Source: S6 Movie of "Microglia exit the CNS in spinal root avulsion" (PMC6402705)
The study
The authors use a laser to injure the spinal sensory root of living, anaesthetised zebrafish larvae, as a model of obstetrical brachial plexus injury, and film how phagocytic cells behave afterwards. They tell microglia from macrophages by whether the cell was inside or outside the spinal cord before injury.

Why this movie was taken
It is part of the analysis of the paths of individual microglia after injury. The larva is Tg(pu1:gfp);Tg(sox10:mrfp), filmed from 4 days post fertilization; no drug treatment is mentioned. Green is GFP in microglia and macrophages, which share this marker; red is membrane RFP in sox10-expressing glial and neuronal cells. Single panel, confocal, fish mounted on its side. The yellow box marks the injury site and the white triangle marks a microglia; other green cells are not labelled. The printed clock runs from 00:00 to 18:15, read as hours:minutes (about 5 min per distinct image, inferred from the frame count); it is an excerpt of a 24-hour recording. Whether 00:00 is the moment of injury is not stated. Playback 10 fps. No scale bar.

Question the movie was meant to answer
How does the marked microglia move over time, relative to the injury site and to other labelled cells?

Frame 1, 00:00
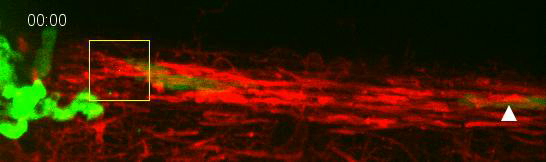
The system is a larval zebrafish spinal sensory root and the neural tissue around it, where sensory axons carry signals from the body into the cord with glia lying alongside them. The sox10 membrane reporter outlines glia and some neurons, here as a dense bundle of parallel fibres with finer processes branching around it. The bundle probably includes a longitudinal tract in the cord, but the reporter alone cannot separate axons from glial wrapping. Microglia and macrophages, the phagocytes that survey tissue and clear debris, both carry pu1-driven GFP, so only their position before injury tells them apart. The experiment asks whether a microglia distant from the laser injury travels toward it, and how it behaves around other phagocytes.

At the start, the marked microglia lies far along the bundle from the injury site, dim and drawn out parallel to the fibres, as if fitted between them. A second dim, elongated GFP-positive profile lies along the bundle and reaches into the injury site. Much brighter, lobed GFP-positive cells crowd just beyond the site, one extending to its edge. Their bulky form would suit activated or debris-filled phagocytes, but their identity is uncertain, and one frame cannot show whether injury drew them there.

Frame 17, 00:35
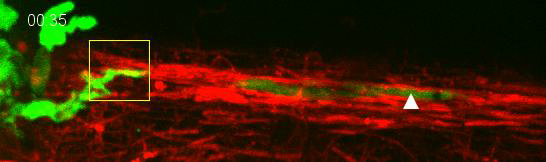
The marked microglia is migrating along the fibre bundle toward the injury site. It barely shifts for the first 10 minutes, then covers more than one and a half widths of the injury box by 00:35. It stays slender and parallel to the fibres, so the tract probably guides or confines it.

The second dim phagocyte does the opposite: it leaves the injury site and glides toward the marked cell until their faint ends nearly meet. Converging paths could reflect attraction between the cells, but travel along a shared track would look the same, and actual contact is not resolved.

A bright phagocyte beside the site draws back slightly, then from about 00:20 pushes a thin, branched process through the injury along the fibres. It enters after the dim cell has gone, so it did not visibly push that cell out; it may be probing damaged tissue. Another bright cell stretches out of the cluster and roams outside the bundle, so not every nearby phagocyte heads into the injury.

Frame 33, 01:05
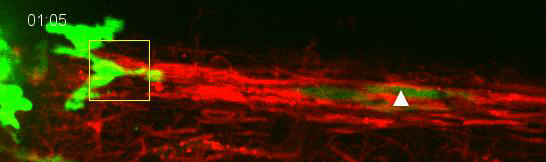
The marked microglia stops advancing. It slides a little further toward the injury until 00:45, holds still for about 10 minutes, then drifts slightly back by 01:05. Meanwhile the second dim phagocyte keeps leaving the injury: its trailing end draws in by about one box width, fastest in the last five minutes, and the cell shortens against the marked one. The stall as the two close up fits contact-dependent arrest, or simple blocking within a shared track. Their faint ends now seem to abut or overlap, but membrane contact is still unresolved.

At the injury, what looked like probing becomes occupation. The bright phagocyte pulls its rear in and shifts its bulk into the site, while a side branch extends, shortens and extends again. By 01:05 its thin leading process reaches past the site along the fibres. It may be seeking debris, though no uptake is visible. The bright cell roaming outside the bundle has returned and spreads against that side branch, so phagocytes are now gathering at the site without the marked microglia.

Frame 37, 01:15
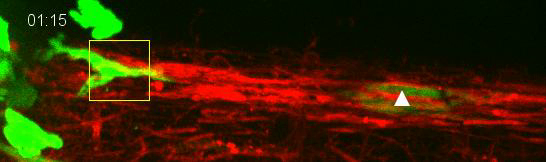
The second dim phagocyte appears to slip alongside the marked microglia instead of staying end to end with it. Its body changes little until 01:10, then largely disappears from its old place within five minutes, while GFP strengthens in a strip parallel to the marked cell, across a thin layer of sox10-positive fibres. This weakens simple blocking in a single-file track. However, a faint strip was already there, so the second cell could instead have left the focal plane, with the strip being part of the marked cell. The marked microglia holds its position, which still suits contact-dependent arrest without proving it.

At the injury, one phagocyte stays branched and anchored, its leading process reaching further along the fibres while a rear branch shortens. The roaming cell peels away from it and leaves the bundle, so the gathering I described was only a brief encounter. Another bright cell stretches into a dumbbell, then pulls in its rear, a typical amoeboid step, without entering the injury.

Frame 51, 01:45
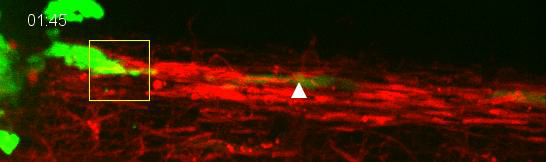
The marked microglia resumes its advance toward the injury as the second dim phagocyte departs the opposite way. They lie side by side until 01:20, then separate into two distinct bodies by 01:25. The marked cell covers almost one box width in those five minutes, then slows, ending about 1.7 box widths closer with a thin process leading. The marked cell's strip stays in the same lane throughout the overlap, while the other cell fills a neighbouring lane and sends processes onward along its own path, so the cells slipped past each other and each kept its original heading. That makes a mutual rebound unlikely. In another movie of this study, two microglia that meet head-on in such a tract both turn back, so contact does not always reverse these cells. The pause may reflect the time needed to squeeze past.

At the injury, the occupying phagocyte withdraws its rear side branch and becomes more compact. Its leading process carries or sheds a bright bulb beyond the site at 01:20; this is gone by 01:25, and the process then shortens and re-extends, suggesting continued probing. Uptake is not visible. The microglia has not reached it, so whether they will interact remains open.

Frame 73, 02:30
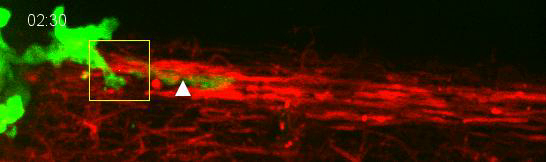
The marked microglia reaches the margin of the injury, advancing almost two more box widths in uneven bursts. Most of that comes by 02:00; it then creeps or holds until 02:20 and advances again by 02:30, its faint leading end now at or just inside the site. It shortens and thickens as its rear catches up with its front, as expected if it slows on arrival. The second dim phagocyte has left the field by 02:00, so the later pause needs no contact with it; local damage cues or tighter tissue could explain it.

The occupying phagocyte withdraws its along-fibre process, leaving a blunt front by 02:05. By 02:15 it sends a bulb-tipped process across the fibres, withdraws it by 02:25, and has a new, branched one out by 02:30. The first retraction precedes any visible contact with the microglia, and the quick repeat suits routine probing rather than avoidance. Another bright phagocyte presses against the occupant, separates by 02:15–02:20, then returns, showing that these encounters recur without fixing either cell in place.

Outside the bundle, a string of sox10-positive beads gathers and climbs toward the fibres from about 02:15. A very faint GFP haze moves with it, so it is probably a phagocyte carrying glial or neuronal membrane.

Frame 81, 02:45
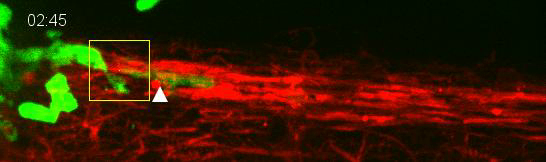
The marked microglia draws its rear in by about a third of a box width by 02:35, then holds, while its faint front stays at or just inside the injury margin. This suits a cell pulling up its trailing end on arrival and then pausing, although damage cues, tighter tissue or the nearby occupant could each cause the pause.

The phagocyte pressed against the occupant detaches within five minutes, appears outside the bundle as a smooth, elongated cell, and is leaving the field by 02:45. Its departure shows that the occupant is a slimmer, arched cell still anchored across the site's edge, so some of the bulk seen at 02:30 belonged to its neighbour. The occupant's process thins at 02:35, regrows its bulb by 02:40 and persists, consistent with repeated probing; no contact with the microglia or debris uptake is resolved.

Another phagocyte crawls in from the cluster, forms several blunt lobes, then by 02:45 turns one arm toward the bundle. This fast, amoeboid movement contrasts with the microglia's slow, fibre-aligned movement.

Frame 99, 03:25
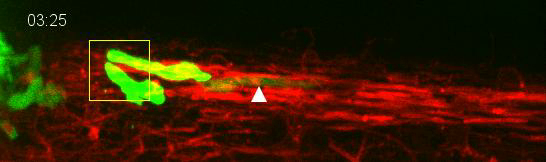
The marked microglia reverses and retreats from the injury along the fibre bundle. It draws its faint leading end back from the margin by about 03:00 and creeps away until 03:10. It then accelerates, covering nearly half of its roughly one-and-a-half-box-width retreat between 03:15 and 03:25. So the stop at the margin did not become occupation.

At the injury, the lobed phagocyte joins the occupant by 03:00. The occupant's process thins, regrows at 03:05 and withdraws by 03:10. Bright phagocytes then pour into the site at 03:15. By 03:25 one GFP-positive body is squeezed along the fibres, its tip reaching the microglia's near end, while another lies across the injury; these could be two cells or two arms of one. Contact repulsion could explain the final rapid retreat, but the withdrawal begins while a clear gap remains, so a released cue, an unresolved thin contact or spontaneous reversal could have started it.

Farther along, the bead-laden body that climbed into the bundle runs away from the injury, covering about three and a half box widths to the far edge by 03:20. Its sox10-positive beads travel with a very faint GFP body, as cargo in a phagocyte would, although uptake itself was not seen.

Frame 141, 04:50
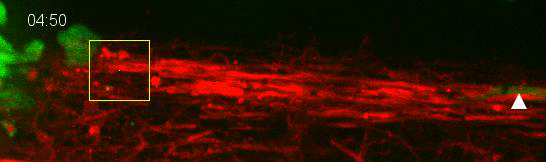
The marked microglia extends its retreat, travelling over four more box widths along the bundle until it reaches the edge of the field. It stays slender and fibre-aligned. It moves little while a bright phagocyte overtakes it, then fastest between 03:40 and 04:00, nearly stops until 04:20, and speeds up again.

The overtaking is visible: the fibre-aligned phagocyte lies along the microglia at 03:30, has drawn ahead by 03:35 and is leaving the field by 03:45. The other bright body separates at 03:30 and leaves the injury outside the bundle, gone by 03:55, so the 03:25 shapes were two cells. Even full overlap with a bright phagocyte does not turn the microglia around, and its fastest travel takes the same direction as the cell that has just passed. Simple repulsion cannot readily explain the whole retreat; a persistent reversal, or following that cell, fits better.

The injury is now free of bright phagocytes, so their occupation was transient. Rounded sox10-positive bodies appear on the cluster side by 03:30 and shift into the site by 03:50–04:00, possibly membrane debris or mobile glial processes. A dim, lobed phagocyte reaches the margin by 04:50, while another extends toward the site until about 04:20, then draws back.

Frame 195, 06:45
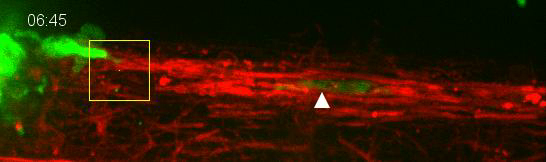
The marked microglia turns back toward the injury, so its retreat was one leg of a shuttle along the bundle. It almost leaves the field by 05:10, reappears with a forked, faint front by 05:45, covers about one and a half box widths by 06:05, slows while shortening into a broader body, then elongates and advances another box width by 06:45. Extending, gathering up and extending again suits crawling between fibres. Because it nearly left view, its identity on return relies on the authors' marker.

The dim lobed phagocyte leaves the margin by 05:10. A bright one sends a thin process that touches the margin at 05:20, draws back, and enters by 05:45; the process thickens, then shortens to a blunt tip by 06:45. The microglia therefore approaches a reoccupied site, which argues against long-range repulsion by the occupant, though short-range repulsion remains possible. Rounded sox10-positive bodies are still there at that first touch and have mostly vanished by 05:30, while the tip is only at the margin. The timing suggests a link, but the process is never seen around them, so uptake by it is not shown.

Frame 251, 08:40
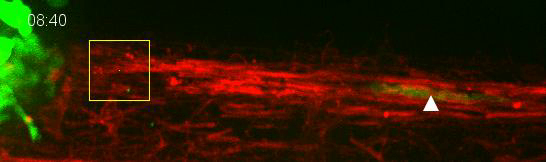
The marked microglia stalls and turns back again, its body nearly two box widths short of the injury. The body gains little until 07:40, but from about 06:55 a thin, faint process reaches ahead, to within about 1.3 box widths of the site by 07:35. The cell withdraws it by 07:40 and draws in its injury-facing end by 08:00, then extends a thin process the other way by 08:20 and follows it, ending about two box widths farther away. Testing ahead, withdrawing and extending toward a new heading suits active repolarisation rather than passive displacement.

The phagocyte probing the injury thins at 07:00 and has left by 07:25, so the microglia reverses away from a vacant site with no neighbour visible nearby. This further weakens repulsion as a necessary trigger. Spontaneous patrolling is plausible: in uninjured zebrafish cord, about a third of microglia travel up and down without a trigger (PMC4553390). A fading damage cue would also fit, and neither is tested here.

Rounded sox10-positive bodies reappear at the site from 07:40, so the phagocyte's visit did not leave it clear of them. Beside the cluster, another phagocyte extends a process along a sox10-positive spot, possibly sampling debris, but engulfment is unresolved.

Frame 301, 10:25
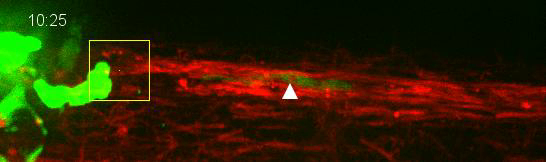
The marked microglia begins a third run toward the injury, so its shuttling continues. It hardly moves until 09:15, drawing in the far end it had extended, then pushes its injury-facing end forward by 09:30. It covers most of its advance of more than two box widths between 09:30 and 10:10, then slows, its faint leading process ending about one box width short of the marked site. The tissue has by now slid up to half a box width past the fixed box, so the gap to the injured tissue itself may be smaller.

A bright phagocyte enters the bundle from the far side by 09:50 and glides up behind the microglia until its front all but meets the microglia's rear at 10:00. It then backs away along the same fibres and is gone from the far edge by 10:20. The microglia had turned before it came and advances throughout, so here the bright cell reverses and the microglia does not.

Another bright phagocyte bulges from the cluster by 10:20 and bends across the injury's near-cluster edge by 10:25. The microglia slows before that arrival, so the reoccupation did not cause the slowing.

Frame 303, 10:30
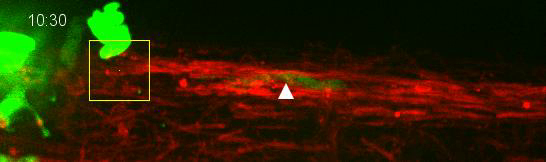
The bright phagocyte crosses the injury rather than settling in it. Within five minutes it withdraws the long arm that pointed toward the cluster and shifts its bulk out of the bundle on the far side, leaving one blunt lobe at the site's edge. Assuming this is the same cell, its bulk moved the way its upturned end already pointed, with the arm as a trailing rear, as expected for a cell that came out of the cluster and hauls its rear after it.

A sox10-positive spot overlapped by the cell at 10:25 is uncovered in almost the same place, so the phagocyte apparently did not carry it away. Overlap alone is therefore poor evidence of uptake here. The remaining lobe now overlaps other sox10-positive material, which may be just contact.

The marked microglia only creeps a little closer, staying slender and fibre-aligned, with no immediate response to the partial vacating of the site.

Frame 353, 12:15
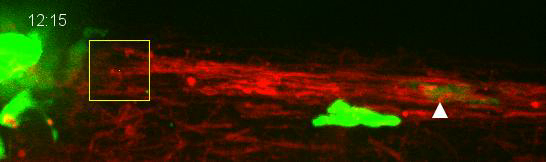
The marked microglia ends its third run short of the injury and retreats again, about two and a half box widths along the bundle. It holds until 10:45, withdraws its faint injury-facing process by 11:05, then moves off with a thin process leading, covering about half the distance by 11:35 and most of it by 11:50. It slows and shortens into a broader body by 12:15. Retracting one end before extending the other fits the repolarisation seen earlier.

The bright phagocyte has left the injury by 10:45, so the microglia again turns from a site free of bright cells. This favours intrinsic patrolling or a weakened cue over repulsion, without excluding a delayed response. Sox10-positive spots lie where the phagocyte's last lobe had been, so the visit did not clear them.

Another bright phagocyte appears at the field's far edge by 11:55 and travels toward the injury just outside the bundle, passing alongside the microglia at about 12:10 and lying on its injury side by 12:15. They pass in separate lanes, in opposite directions, long after the reversal began and with no visible effect on the microglia.

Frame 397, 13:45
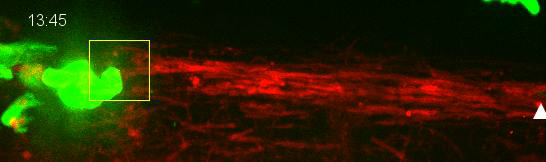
The marked microglia prolongs its retreat until it leaves, or nearly leaves, the field, so its short, broad form at 12:15 was a pause within the same leg. It barely moves until 12:35, covers about one box width between 12:45 and 13:00, then dims at the field edge by 13:15. Its later behaviour is out of view.

The bright cell beside the bundle keeps travelling toward the injury: it veers a little farther from the fibres by 12:25, reaches the site at 12:35, stretches across its lower edge at 12:40, and by 12:45 has merged with the cluster, leaving only a finger outside. It covers more than four box widths in 30 minutes, far faster than the microglia. This brief passage comes while the microglia is already retreating and more than four box widths away, so it did not start the retreat; persistent patrolling fits better.

In the cluster, a broad lobe advances by 13:30, and a notched, bulky cell lies at the site's edge by 13:45. Its fast entry suits amoeboid crawling. A neighbouring phagocyte keeps a sox10-positive spot as its thin process disappears, possibly engulfed debris, though overlap in depth remains possible.

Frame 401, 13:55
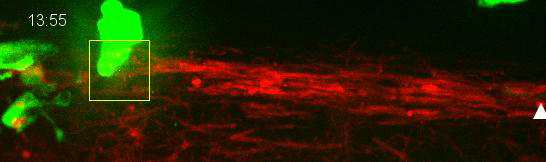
The bulky phagocyte crawls through the injury instead of settling there. By 13:50 its body fills most of the site, with a blunt arm pointing out of the bundle and a rounded rear toward the cluster. Five minutes later that rear has been pulled in and most of the cell lies outside the bundle, leaving a tapering tail in the site. Extending a broad front and then hauling the rear after it fits amoeboid migration. The route from cluster to outside repeats the 10:25–10:30 crossing, so phagocytes use this passage more than once.

Within the cluster, the phagocyte overlapping the sox10-positive spot grows thin processes, faint at 13:50 and, by 13:55, including one with a bulbous tip. The spot stays with the cell, as engulfed debris would, but uptake is unproven.

The marked microglia remains at or beyond the field edge; a faint GFP trace there at 13:55 could be its tip returning.

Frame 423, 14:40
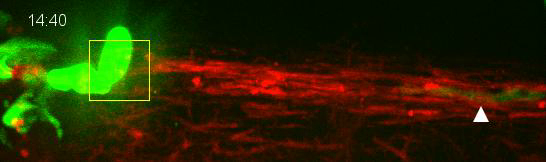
The marked microglia comes back into view and starts a fourth run toward the injury, so it left the field only for part of another shuttle. It creeps until about 14:15 and covers roughly half of its one-box-width advance between 14:30 and 14:40, with a long, faint front threaded between fibres. Its identity again rests on the authors' marker.

The bulky phagocyte clears the injury by 14:00 and lingers just outside the bundle until 14:20, partly beyond the field. A bilobed cell, probably the same one, pushes back in from 14:25 and by 14:40 bends through the site toward the cluster. The shape resembles the 10:25 cell, but here it enters from outside, so a bent form with an arm toward the cluster does not by itself tell which end leads. The microglia's return begins before this re-entry and quickens during it, further evidence against long-range repulsion.

A cluster phagocyte's thin process nears the site by 14:05 and is gone by 14:15. The bulky cell now overlaps sox10-positive bodies; uptake is unproven.

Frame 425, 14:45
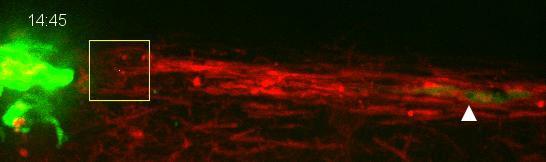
The bulky phagocyte crosses the injury back into the cluster, completing its turn within five minutes. The arm that pointed toward the cluster at 14:40 proves to be its leading end: the upturned limb is pulled out of the site, and the cell's bulk merges with the cluster, leaving a blunt end just short of the injury. This is the reverse of the 13:45–13:55 crossing, so, if it is the same cell, the phagocyte is shuttling through the site much as the microglia shuttles along the bundle, only faster.

Small sox10-positive bodies are uncovered in and beside the vacated site, so the cell did not clear it. Sox10 signal overlaps the merged cells, but similar material already lay there, so transported debris cannot be inferred.

The marked microglia continues its fourth run, its body creeping about a fifth of a box width closer as its rear draws in. The phagocyte's departure brings no immediate change of course.

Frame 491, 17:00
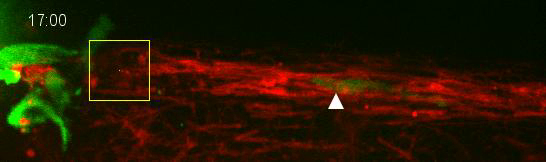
The marked microglia ends its fourth run in mid-bundle and starts to back away, without another phagocyte visible nearby. It covers about two box widths by 15:30 and another half by 15:50. Its body stops well over two box widths short of the marked injury, but a faint front reaches to about one and a half between 15:50 and 16:05. The injured tissue may be closer than that, because it has slid about half a box width or more toward the cell. The cell withdraws this front by 16:20, gathers into a broader form, and drifts back by about a third of a box width by 17:00, with faint GFP trailing away from the injury, perhaps a new leading process. Bright phagocytes stay out of the site throughout, so occupation neither drove nor was needed for this reversal. Intrinsic patrolling or a weakened cue remains likelier.

In the cluster, the bulky phagocyte withdraws by 15:05, spreads back until 16:15, then retracts. A sox10-positive mass remains in place as it comes and goes, so their earlier overlap probably reflected contact or depth, not cargo. A dim, elongated GFP-positive profile appears outside the bundle beside the site by 16:45, after the microglia had withdrawn its front.

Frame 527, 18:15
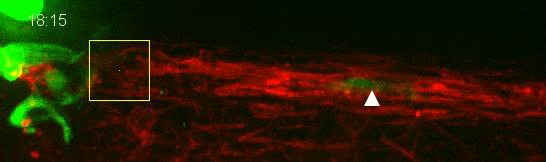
The marked microglia stops retreating and parks in mid-bundle. Its body shifts about a third of a box width farther from the injury by 17:15, partly following the faint process that reaches away. The tip of that process persists until about 17:25 and is drawn in by 17:40; the cell then holds, fibre-aligned, keeping only a short extension on that side. The body therefore followed its new front for only a short way. Repolarisation can apparently start and stall, as expected of intrinsic patrolling.

No bright phagocyte enters the site. The dim profile outside the bundle fades by 17:25, and a very bright phagocyte bulges beside the cluster by 17:40, rounds up by 17:50, then draws back. The microglia's halt begins before this arrival. The sox10-positive mass stays within the cluster, still without demonstrated uptake.

Over the excerpt, the microglia shuttles along the tract, reaching the injury margin only once and ending about three box widths from the marked site. The tissue has slid roughly half to three-quarters of a box width past that fixed mark, so the true gap is probably smaller. Close encounters may pause the cell, but several reversals occur without a visible neighbour, and it keeps its heading when other phagocytes slip past or overtake it.

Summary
Pu1-GFP phagocytes move through a sox10-positive fibre bundle beside an injured sensory root. The bundle is probably the dorsal longitudinal fasciculus, where dorsal root ganglion sensory axons run with oligodendrocyte-lineage cells (PMC9207214). The marked microglia is slender, dim and fibre-aligned, and it shuttles along the bundle by extending one end and drawing in the other. It runs toward the injury from 00:00, pauses beside a second dim phagocyte (about 00:45–01:20), slips past it, and reaches the margin by 02:30. It retreats from about 02:50 to the field edge by 04:50. Two further runs stop short, turning back at about 07:45 and 11:00. It leaves or nearly leaves view around 13:15, makes a fourth run until 15:50, and parks about three box widths from the marked injury by 18:15. Meanwhile bright, lobed phagocytes, probably macrophages, enter and leave the site within minutes to an hour or two, crossing it by amoeboid crawling. Uptake is never seen happening and sox10-positive bodies often remain after visits, but one very faint GFP body carries sox10-positive beads along the bundle (02:45–03:20), so some phagocytes probably hold debris.

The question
The movie answers this partly. The path is clear: the microglia moves back and forth along the bundle, reaching the injury margin once (02:30–02:45) and never settling there. Distances are to a fixed box, while the tissue slides roughly half to three-quarters of a box width past it, mostly after 06:00, so later gaps are probably overstated. Relative to other cells, it pauses at the second dim phagocyte but both keep their headings. A bright phagocyte passes right along it at 03:30 without turning it; another comes up behind it at 10:00 and itself turns back. Its first retreat began before visible contact, and the reversals around 07:45, 11:00 and 16:00 occur with no bright phagocyte at the site. Contact may change its pace but is not shown to set its direction. In uninjured zebrafish cord, about a third of microglia patrol up and down without a trigger (PMC4553390), so shuttling need not be a response to injury. This is one cell, without an uninjured control, and its identity after leaving view rests on the authors' marker.

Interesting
1. The dim phagocytes stay fibre-aligned, whereas bright ones are mostly lobed and faster. Brightness alone is unsafe for identity: in another movie of this study the labelled microglia is brighter than the labelled macrophage. Shape is not decisive either, since bright cells also become slender inside the bundle (03:30, 10:00). Photoconverting cells inside or outside the cord before injury, or adding a microglia-specific reporter, would test it.

2. Bright phagocytes cross the injury repeatedly, and one probably passes both ways (13:45–14:45); another runs beside the bundle and over the site's edge into the cluster (12:15–12:45). The site might be a passage through a damaged boundary rather than only a feeding place. I am moderately sure of the crossings but not of the boundary. Labelling the glial limitans or basement membrane and comparing uninjured roots would test it.

3. Sox10 membrane signal falls by about a third along the bundle and by slightly more where the injured tissue now lies. The fall is seen across the bundle, which suits bleaching, and part of the loss inside the box is tissue sliding out of it. Extra loss at the injury could be degeneration, but my confidence is low. Separate axon and glial labels, full stacks and an uninjured root imaged identically would distinguish these.

